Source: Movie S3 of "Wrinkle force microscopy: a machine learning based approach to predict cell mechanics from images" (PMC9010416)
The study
The authors culture cells on a plasma-treated silicone (PDMS) substrate whose stiff surface layer can buckle into wrinkles under cell forces. They train a generative adversarial network on paired microscope images and traction force microscopy data, mainly from A7r5 rat smooth muscle cells, to estimate forces from images alone.

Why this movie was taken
It is a sample time-lapse of the force estimation, here on a mouse embryonic fibroblast (MEF). No drug or genetic treatment is stated. Single panel: grey microscope image with overlays. Arrows give the estimated traction force on a grid, their direction showing force direction and their colour the magnitude (colour bar, 0 to 200 Pa, dark blue low, dark red high). Magenta lines are not explained in the caption; they are probably the extracted substrate wrinkles. The forces are network estimates, not direct measurements. Substrate: CY 52-276 parts A and B mixed 1.1:1. 5 min per frame, 25 frames, no printed clock. Scale bar 20 µm.

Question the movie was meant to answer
What size, direction and distribution of traction forces does the system estimate for a living cell, and do they change over time?

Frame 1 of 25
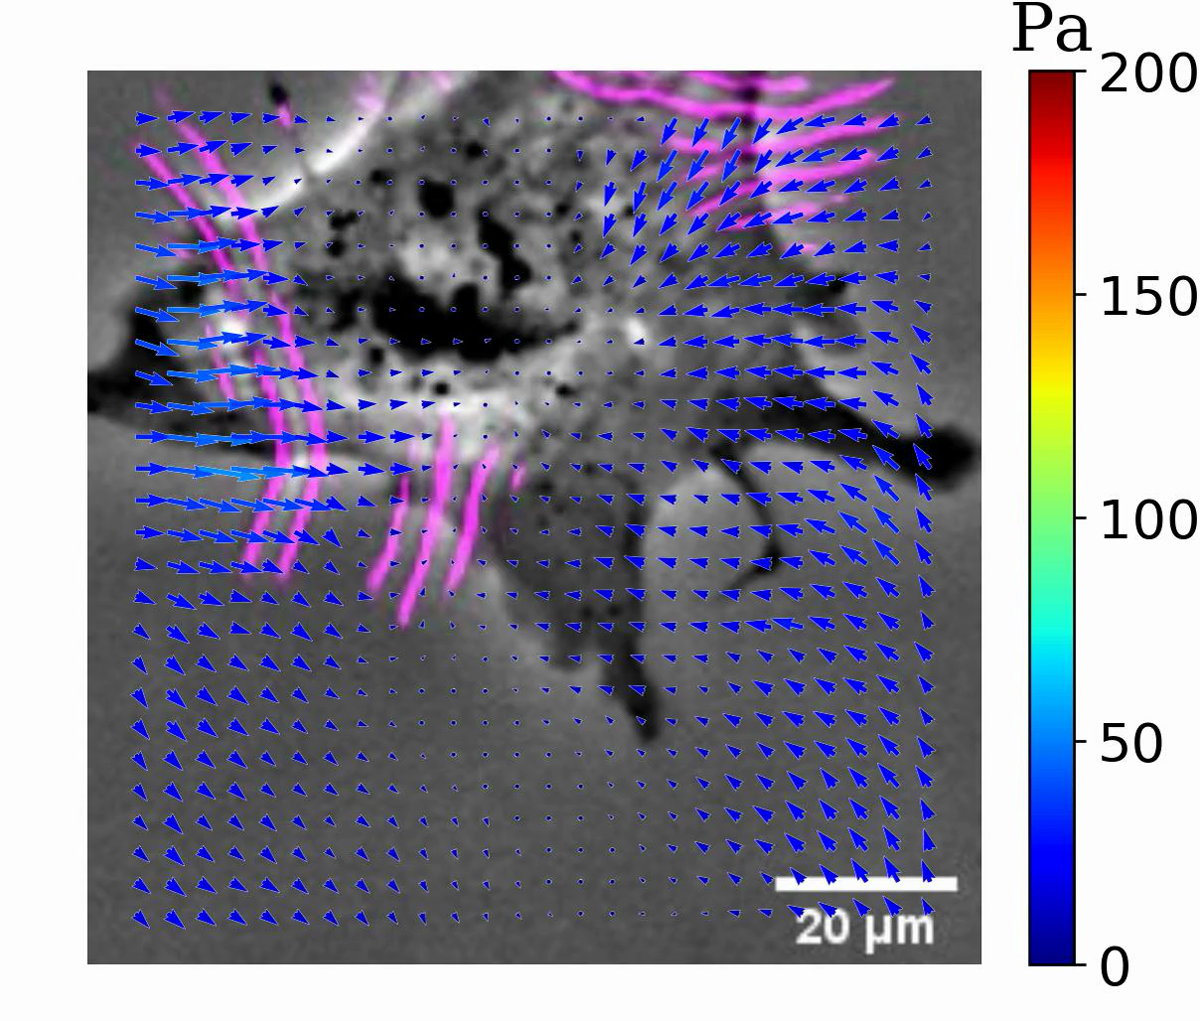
This mouse embryonic fibroblast is holding its substrate under inward tension. In fibroblasts generally, myosin II pulls on actin stress fibres, and integrin-based focal adhesions pass that pull to the surface, with the adhesions on opposite sides balancing one another. Here the surface is silicone with a stiff skin, so where the cell shortens it, the skin buckles into wrinkles roughly perpendicular to the compression. The network reads this image to estimate traction. Actin, myosin and adhesions are unlabelled, so their roles are inferred.

The cell is already well spread and polygonal, with a granular, vesicle-rich central body, probably around the nucleus, and several tapering arms separated by concave edges, a shape typical of tension between discrete anchorage sites. Estimated tractions converge on the body and fall almost to zero beneath it. They peak at roughly 50–60 Pa beside one broad arm, where long wrinkles lie across the force direction; the opposite side pulls back more weakly, mostly below about 40 Pa. Shorter wrinkles fan out beneath the body and at another edge, so contraction has several axes. Arrows over cell-free substrate cannot be local cell pulling and probably reflect the network's limited spatial precision.

The series asks whether this pattern holds or shifts over two hours.

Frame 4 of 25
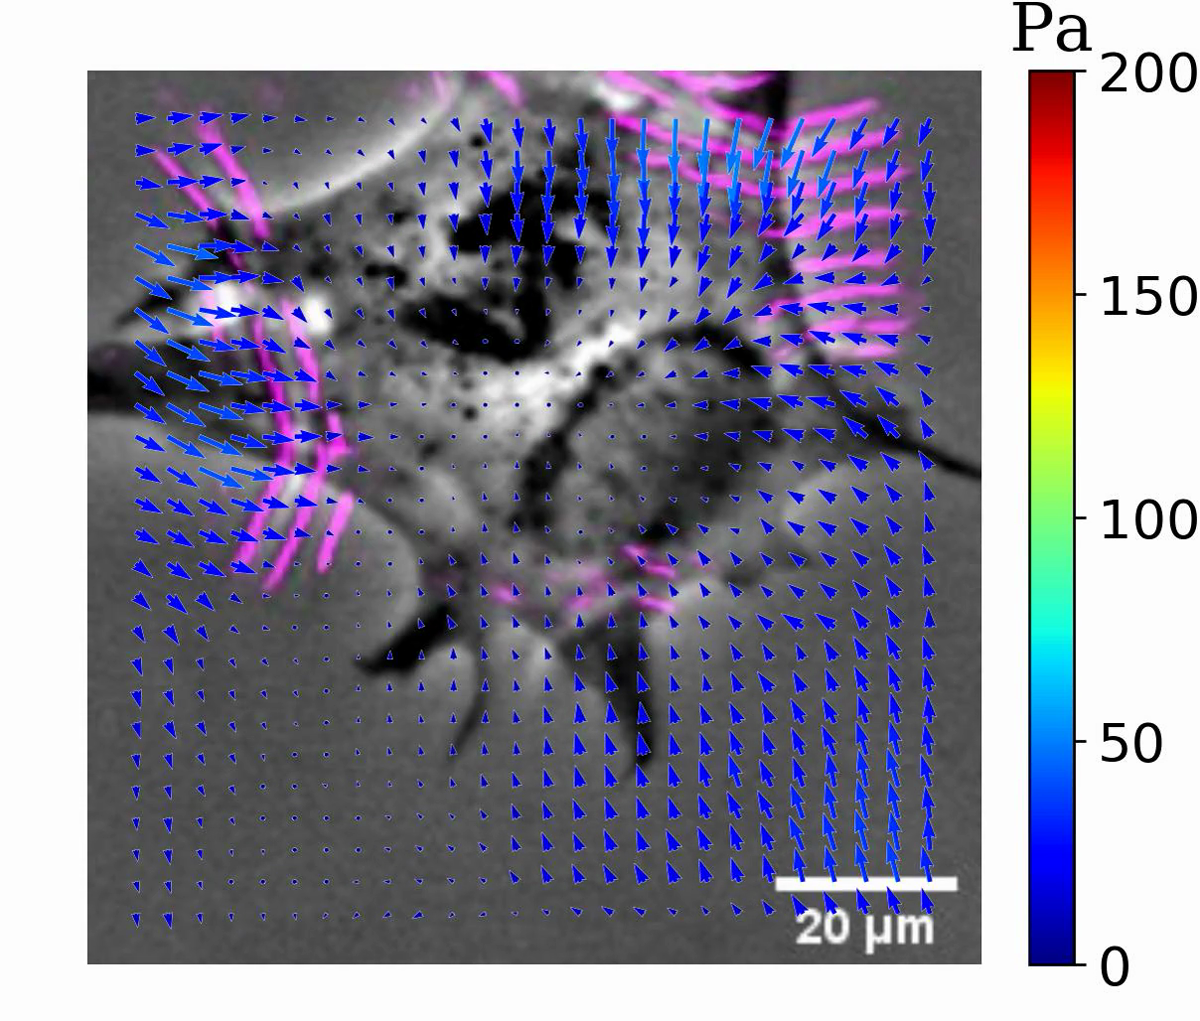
The fibroblast has redirected its contraction within 15 minutes rather than simply pulling harder everywhere. The three wrinkles beneath the body vanish within the first 5 minutes, so compression there has relaxed. Meanwhile wrinkles multiply along the arm on the far side of the body from the broad arm, and the inward pull at that edge strengthens from about 30 Pa to a peak near 80 Pa at 10 minutes before easing to about 50 Pa. Short new wrinkles across the base of the lower lobe fit this added axis. The broad arm keeps its wrinkles and roughly 50 Pa, so that anchorage persists.

The cell margin is being remodelled too: the lower lobe divides into narrow processes, the thin side arm lengthens and slims, and a rounded sheet fills the gap between them. Probably Rac-driven actin assembly spreads the sheet while adhesions turn over and myosin tension shifts between the remaining anchors. The dark curved band bounding the sheet may be a ruffle or fold.

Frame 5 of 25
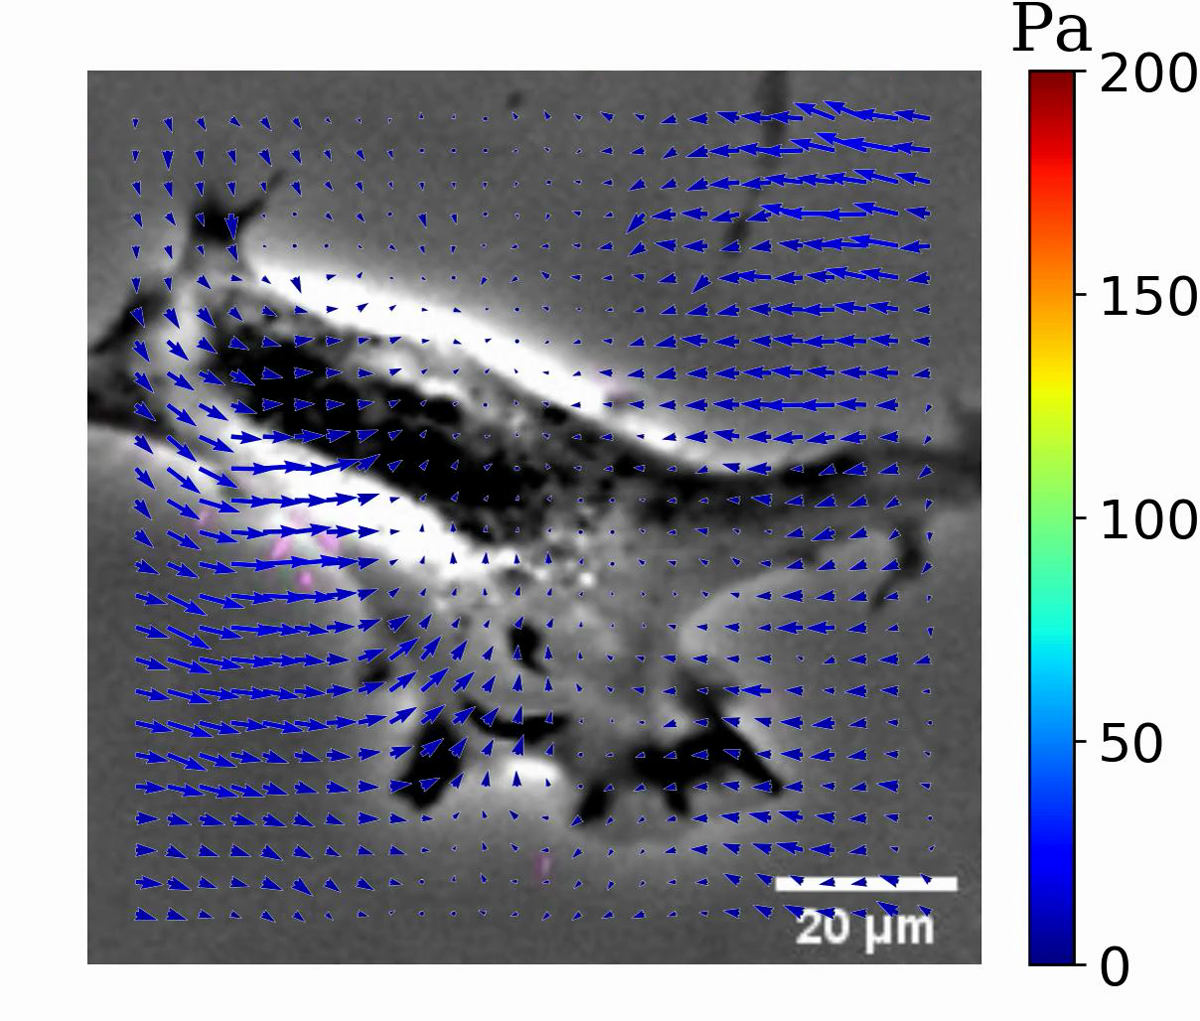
The fibroblast has lost its hold along the far edge and collapsed toward its remaining anchors, shedding much of its tension. That edge lay beyond the field five minutes ago and has now withdrawn by at least 30 µm near its middle, leaving a thin strand, probably a retraction fibre, on bare silicone. The recoil probably reflects adhesions failing or disassembling under myosin-driven tension, though a gap in the recording cannot be excluded.

Almost all the wrinkles disappear and estimated tractions fall from about 50 Pa to roughly 20 Pa, so the skin springs back elastically once unloaded. The body narrows into a spindle between the broad arm and the opposite side arm, with bright halos suggesting it has thickened. Remaining traction runs mainly inward along this axis. Estimates over the vacated substrate are doubtful.

Meanwhile the lower lobe has spread outward, its margin carrying dark, ruffle-like folds. Its protrusion alongside retraction opposite suggests the cell is repolarising toward that lobe.

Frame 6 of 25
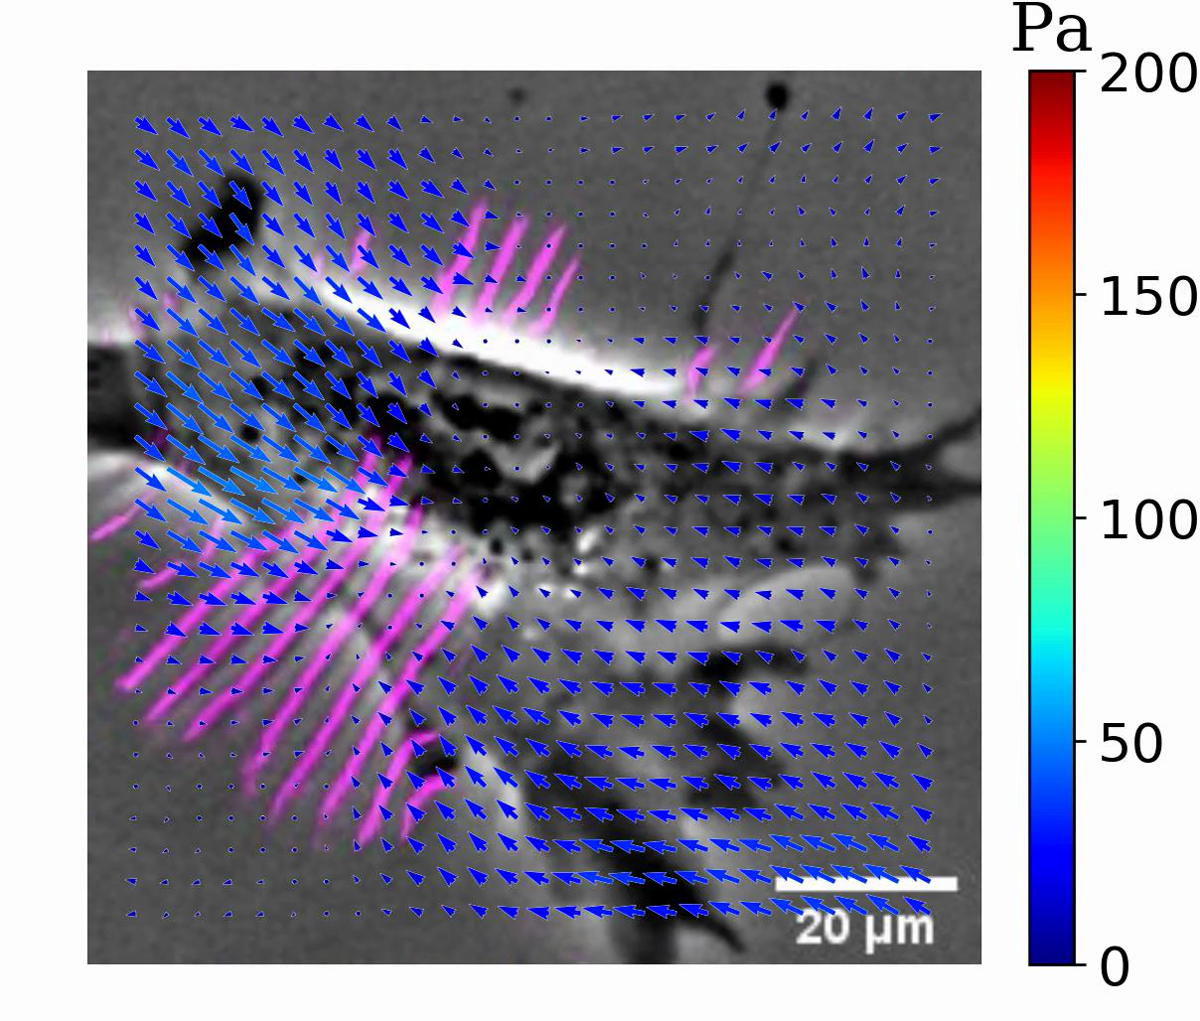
The fibroblast has rebuilt its tension within about five minutes and pulls along a new oblique axis, so the earlier collapse was a transient unloading, not a lasting loss of contractility. About ten long, parallel wrinkles now cross the gap between the broad arm and the lower lobe. Shorter ones with similar orientation flank the withdrawn edge, as expected if one dominant contraction is compressing the silicone skin. Estimated traction recovers to roughly 50–60 Pa at the broad arm, directed toward the lobe, which pulls back at about 30–40 Pa.

The lobe has extended a long process beyond the field, strengthening the case for repolarisation toward it. New adhesions there probably matured enough to bear load, letting myosin II pull against them. The body's lower halo fades as the cell apparently flattens and respreads, while the abandoned strand thins to a fibre with a terminal bead, consistent with a retraction fibre. Wrinkles reach bare silicone because the skin transmits compression beyond the cell.

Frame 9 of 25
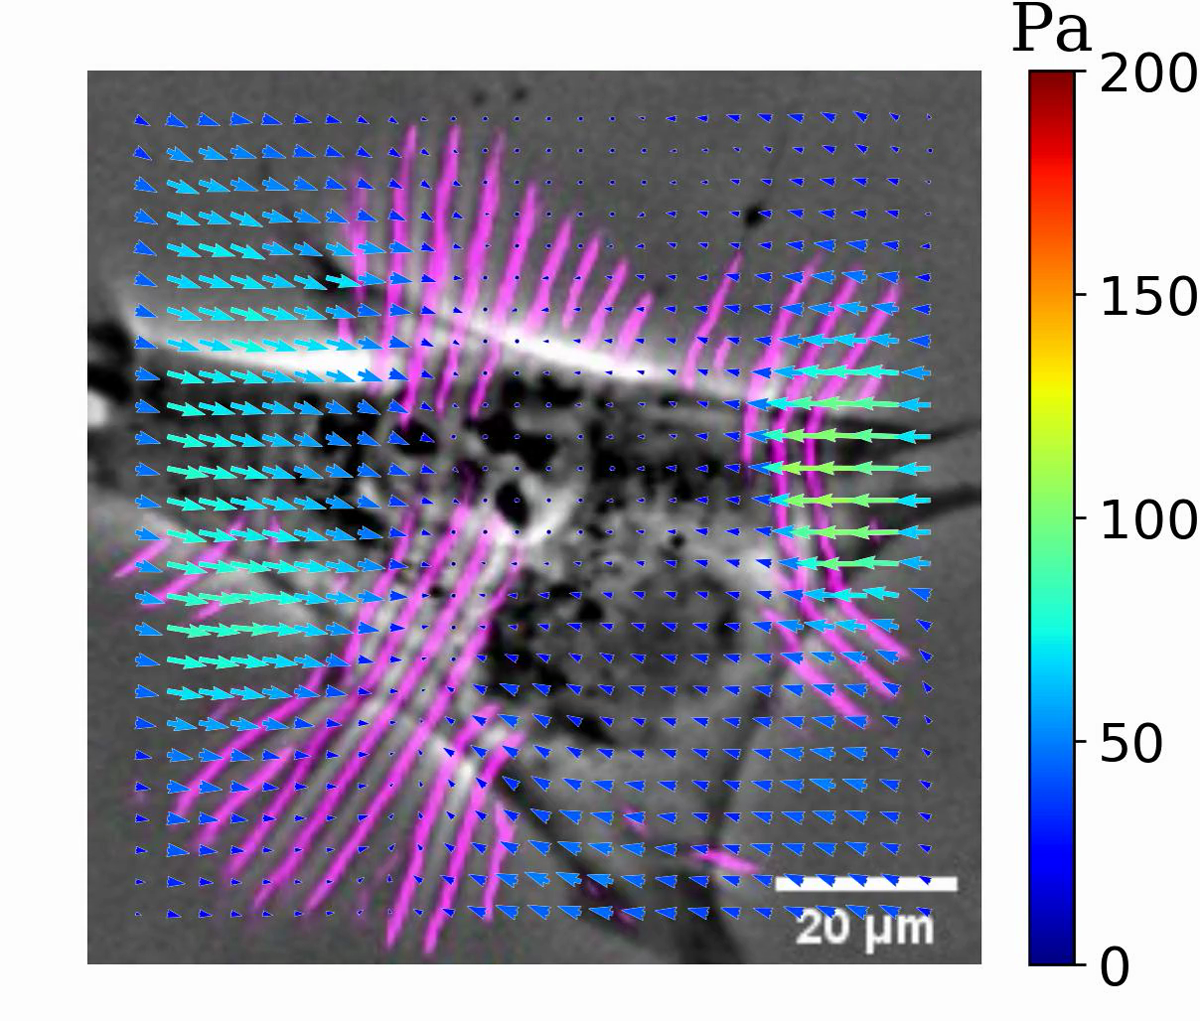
The fibroblast has raised its tension well above its earlier level and added a dominant pull along the body's long axis. Traction surges first at the broad arm, to roughly 140–150 Pa within five minutes, while the lower lobe resists at about 85–95 Pa. The load then passes to the opposite side arm: new wrinkles curve across its base at ten minutes and persist, with estimates near 110 Pa, as the broad arm eases to about 85 Pa and the lobe to about 50 Pa. The oblique wrinkles between broad arm and lobe lengthen at first and remain, hardly turning, so that compression continues beneath the long-axis pull. Probably adhesions on the side arm strengthened under load and stress fibres aligned between the two ends, though neither is labelled.

Meanwhile the lobe's folded margin smooths into a rounded sheet, and dark granules appear within it, suggesting cytoplasm and organelles are moving in behind the protrusion. The beaded retraction fibre shortens toward the cell by about 13 µm, fastest in the last interval, consistent with its tip having detached.

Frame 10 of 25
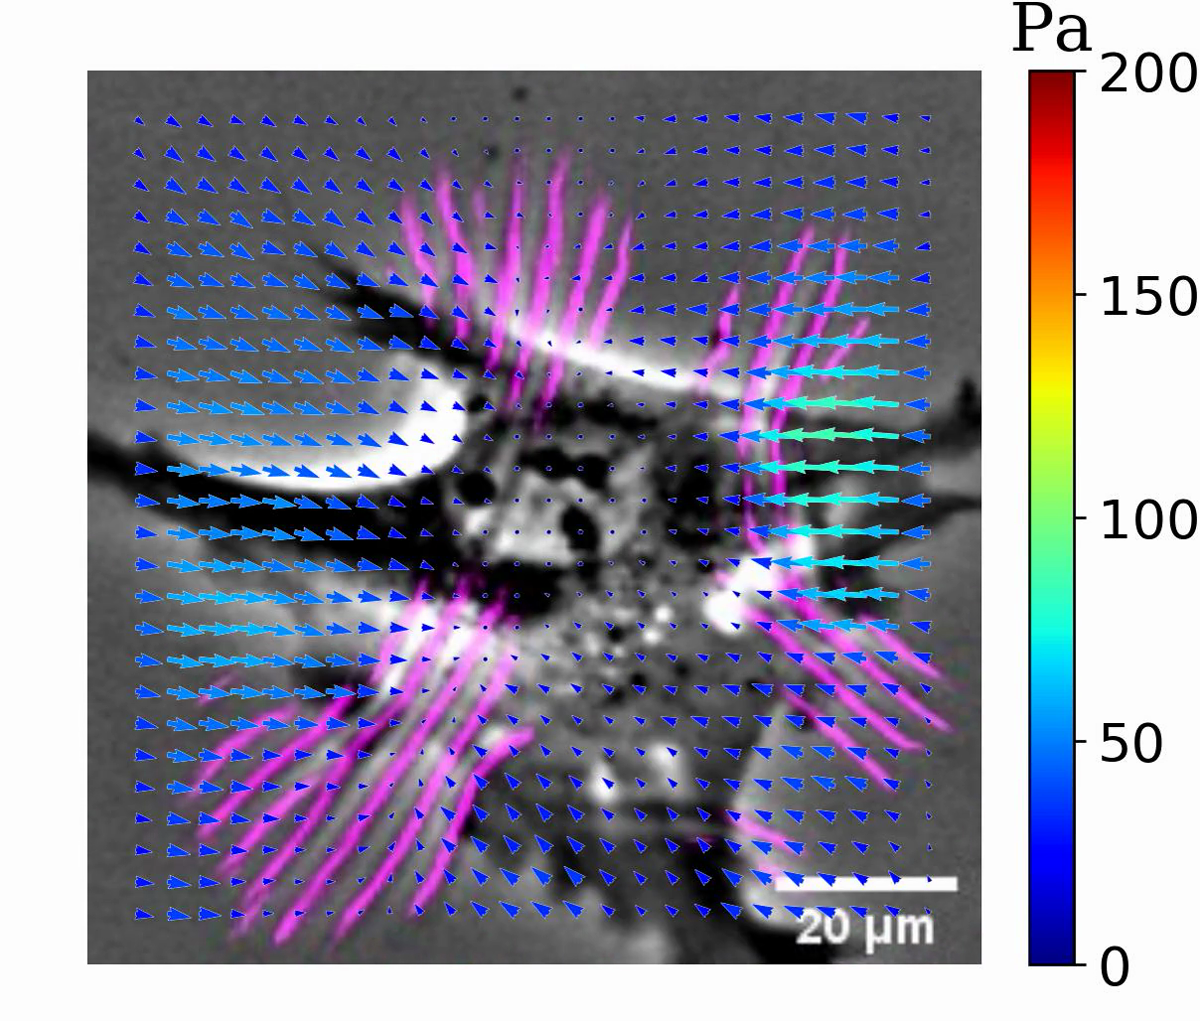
The fibroblast has partly lost its grip on the broad arm, and tension has fallen at both ends of the main axis. The arm's upper margin pulls back by roughly 15 µm in five minutes, leaving a deep, halo-rimmed concavity between a tapering upper strand and a narrower, darker arm, which has probably thickened. Some adhesions there probably failed or disassembled after the recent high load, with the strand and narrowed arm marking attachments that held.

Estimated traction drops to about 50–60 Pa on this side and 80–90 Pa at the opposite side arm, as force balance predicts. Unlike the earlier collapse, many wrinkles persist, though those above the body are fewer and displaced toward the side arm, so the remaining anchors still carry load.

Granules and bright vesicles now fill much of the lower lobe's formerly smooth sheet, supporting movement of cell contents into it. The beaded retraction fibre is no longer visible; it was probably reabsorbed or torn away.

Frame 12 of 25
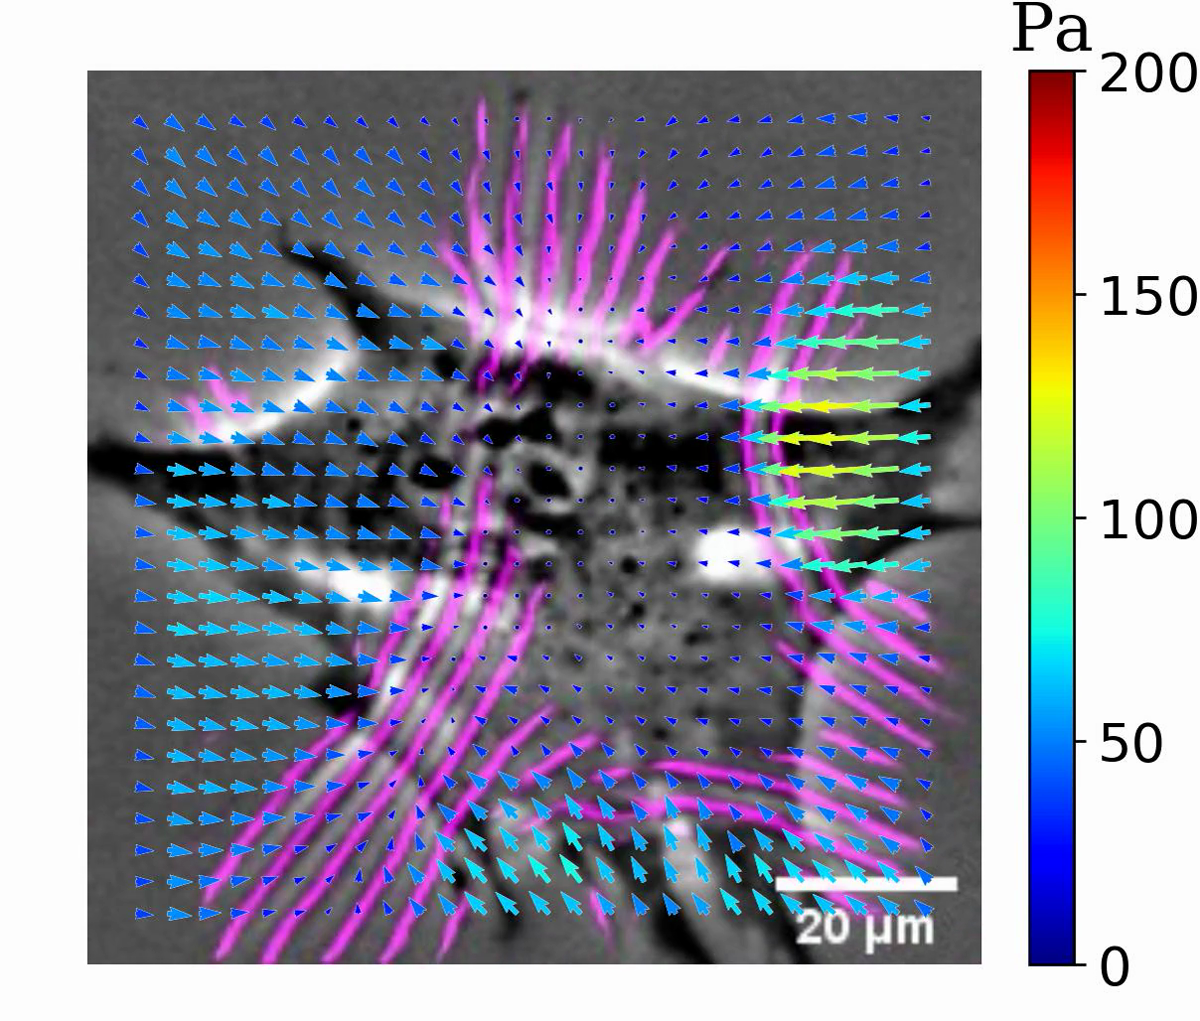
The fibroblast is respreading and turning its lower lobe into a third load-bearing anchor. Within five minutes, long wrinkles form across the lobe's base, and estimated traction there jumps from about 40 Pa to roughly 90 Pa, directed toward the body. It then eases to about 75–80 Pa, but the wrinkles persist. Protrusion there has thus been followed by sustained pulling, probably as adhesions matured and myosin-bearing stress fibres connected them to the body.

Traction at the side arm climbs steadily to about 130 Pa, while the broad arm's side stays near 60–70 Pa but pulls over a wider front. The deep concavity there partly fills, its margin advancing by roughly 10 µm, so the recent loss of grip was brief. Granules enter the refilled region, the dark arm broadens and pales, and the body's granules spread out, all consistent with flattening. Load shared among three anchors probably lets the cell contract strongly without recoiling.

